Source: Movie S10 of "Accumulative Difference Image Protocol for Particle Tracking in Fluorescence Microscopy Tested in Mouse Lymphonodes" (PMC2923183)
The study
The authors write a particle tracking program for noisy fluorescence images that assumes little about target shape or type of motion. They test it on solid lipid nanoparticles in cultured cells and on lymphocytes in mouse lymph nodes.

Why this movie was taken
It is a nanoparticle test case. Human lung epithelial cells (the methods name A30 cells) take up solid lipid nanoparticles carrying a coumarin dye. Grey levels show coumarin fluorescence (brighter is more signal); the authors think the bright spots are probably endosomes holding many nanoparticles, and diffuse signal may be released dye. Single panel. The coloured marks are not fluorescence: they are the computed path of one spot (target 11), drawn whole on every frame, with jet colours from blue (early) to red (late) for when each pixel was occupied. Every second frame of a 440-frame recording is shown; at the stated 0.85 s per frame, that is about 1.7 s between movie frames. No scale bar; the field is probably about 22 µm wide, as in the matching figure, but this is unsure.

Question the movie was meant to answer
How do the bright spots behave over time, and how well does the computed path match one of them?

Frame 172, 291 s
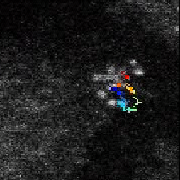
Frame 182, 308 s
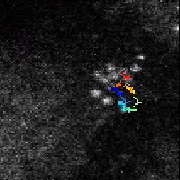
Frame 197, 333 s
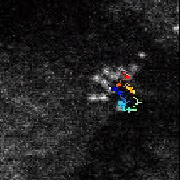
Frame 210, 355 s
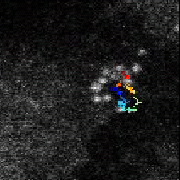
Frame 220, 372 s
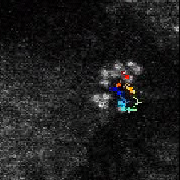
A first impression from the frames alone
Two neighbouring rows of vesicles seem to tilt the same way, a possible local rotation that step correlation could miss. Seen: at 333-340 s the row above the pair slopes down toward the group and the flank pair lies nearly level. By 350 s both slope up toward the group, roughly parallel, and they still do at 360 s. At 355 s the pair is nearly level again while the row stays tilted, so any coupling is loose. Inference: both rows may ride on one turning or shearing piece of cytoskeleton or membrane network. In a rotation, vesicles on opposite sides move in opposite directions, so the weak step correlation in the summary does not exclude shared movement of this kind. Alternatives are independent moves, such as the outer vesicle creeping down and an inner one running through, that give similar tilts by chance.

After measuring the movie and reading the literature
Two vesicle pairs tilt alike once; cause unproven
In one event in one cell, two neighbouring pairs of glowing vesicles turned the same way a few seconds apart, but nothing near them turned as one body, so a shared local rotation is not supported and chance timing remains the likeliest reading.

The test that would settle this, an independent repeat or labelled microtubules, actin or ER, could not be run: there is one event in one recording. Over the whole track one test also went against my reading.

The tilt is real. The same recording exists at full rate (S11) and unmarked (S4). With twelve vesicles tracked, the outer two of the upper row go from -40 to +45 degrees between 338 and 350 s. The flank pair goes from -16 to about +35 between 344 and 350 s, falls to +12 near 357 s, and rises again. The reader's timings hold.

A shared rigid rotation is not supported. First the row's outer vesicle descends while the pair hardly turns. Then row vesicles 6 and 7 pivot about each other while, in the pair, vesicle 9 swings about a nearly still partner. The pair then reverses while the row stays put. The lines joining row to pair turn 5-19 degrees, against 86 and 46 for the pairs. A rigid fit is no better than for random vesicle sets. Vertical shear fits the four vesicles better (R2 0.83), just under the 95% level of random sets, and fails once neighbours are added.

Timing is less clear. In the event window the correlation of turning speeds is 0.39 (p = 0.13), or 0.59 at the best delay (p = 0.14-0.24). Over the whole track the zero-delay match is borderline (p = 0.054-0.060), and with free delay it exceeds all 84 shifted versions; the row's inner pairings also pass some delayed tests (p = 0.012-0.024). Before the event, zero delay gives p = 0.043-0.048 but free delay 0.20. So the biggest turns do line up, with a short delay, but the free-delay match rests on this one event. Elsewhere, strong double turns agree in direction in 1 of 4 cases.

My best reading, at about 65%, is separately moved touching vesicles with coincident timing. That independence is inferred. A relayed push or a local shear together keep about 27%; rigid rotation about 3%.

As a by-product, both pairs kept a spacing near 6 pixels while turning through about 100 degrees; contact or tether is untested.

The paper mentions clustering, erratic motion and interactions. Figures 1-6 and the supplement parts opened do not show the tilt. The closest opened paper tracks the angle of magnetic endosome chains (PMC2850365). What is left as new is one uncoupled-or-coupled double turn, of low interest.

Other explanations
1. One shared rigidly rotating patch. For: same sense, about 40 deg each in 406-412 (1 event). Against: rigid R2 0.44; lines between pairs turn 5-19 deg; pair reverses alone. About 3%.
2. Local vertical shear, or two parallel tracks turning together. For: shear R2 0.83, and the near-unturned line between pairs is expected. Against: random sets reach 0.85 at 95%; neighbours do not follow (R2 0.25). An affine R2 of 0.99 in 406-412 is not special: 6% of 486 pair-of-pairs windows reach it. About 12%.
3. A push passed on with a delay of 2-4 frames, row then pair. For: lag-2 r 0.86 in 399-416; whole-track best-lag result above. Against: event-window lag-scanned p 0.14-0.24 (399-416: 0.18); 6 and 9 are 13-14 px apart and do not touch at 398 or 413. About 15%.
4. Artefact (drift, marks, swapped identities). Against: seen in unmarked S4, continuous tracks, still neighbours. About 3%.
5. Movement through focus posing as tilt. Not testable in one plane; steady 6.1 px pair spacing argues against it. About 2%.

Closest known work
Nearest opened: PMC2850365 (passages). Magnetic nanoparticle-loaded late endosomes form cohesive chains in a magnetic field; chain angle is measured, and single endosomes sometimes leave. Same: angle of chains of particle-loaded endosomes, a member leaving. Differs: the field makes the chains; no test of two neighbouring chains in the passages read. Left as new here: only one same-direction double turn without a field, not shown to be coupled.
PMC6125338 (opened at passages): myosin-II affects small vesicle movements; vesicles coming close to a neighbour were discarded, so no pair test.
PMC11304332 (not opened, abstract opening) and PMC5638882 (not opened): turning of single cargoes carrying anisotropic probes, not of vesicle pairs.
PMC4790857 (not opened): microtubules in epithelial cells bend by pinning and pulling, a possible cause of shared motion.
PMC13015778 (not opened): proposes cargo moving along with moving microtubules.

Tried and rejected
Rigid, shear and affine fits, with neighbours added; lag scans with lag-scanned nulls for 6-7, 6-8 and 7-8. Lag-2 r 0.86 alone is not used as proof: the window was picked after seeing the event (scanned p 0.18). The near-perfect affine fit was dropped after its own null. Fixed spacing as a resolution artefact was rejected with synthetic pairs.
Limits: power (half-shared motion found in 95% of simulations, 0.3 shared in 45%) applies to zero lag over the whole track, not to the short event window or to delayed coupling. S4 frames 1-320, the lower cluster and S5 pairs were not tracked. Pixel size is uncertain (22, 100 and 120 um fields), so distances stay in pixels. An earlier draft listed a paper id that no search returned; it is removed.

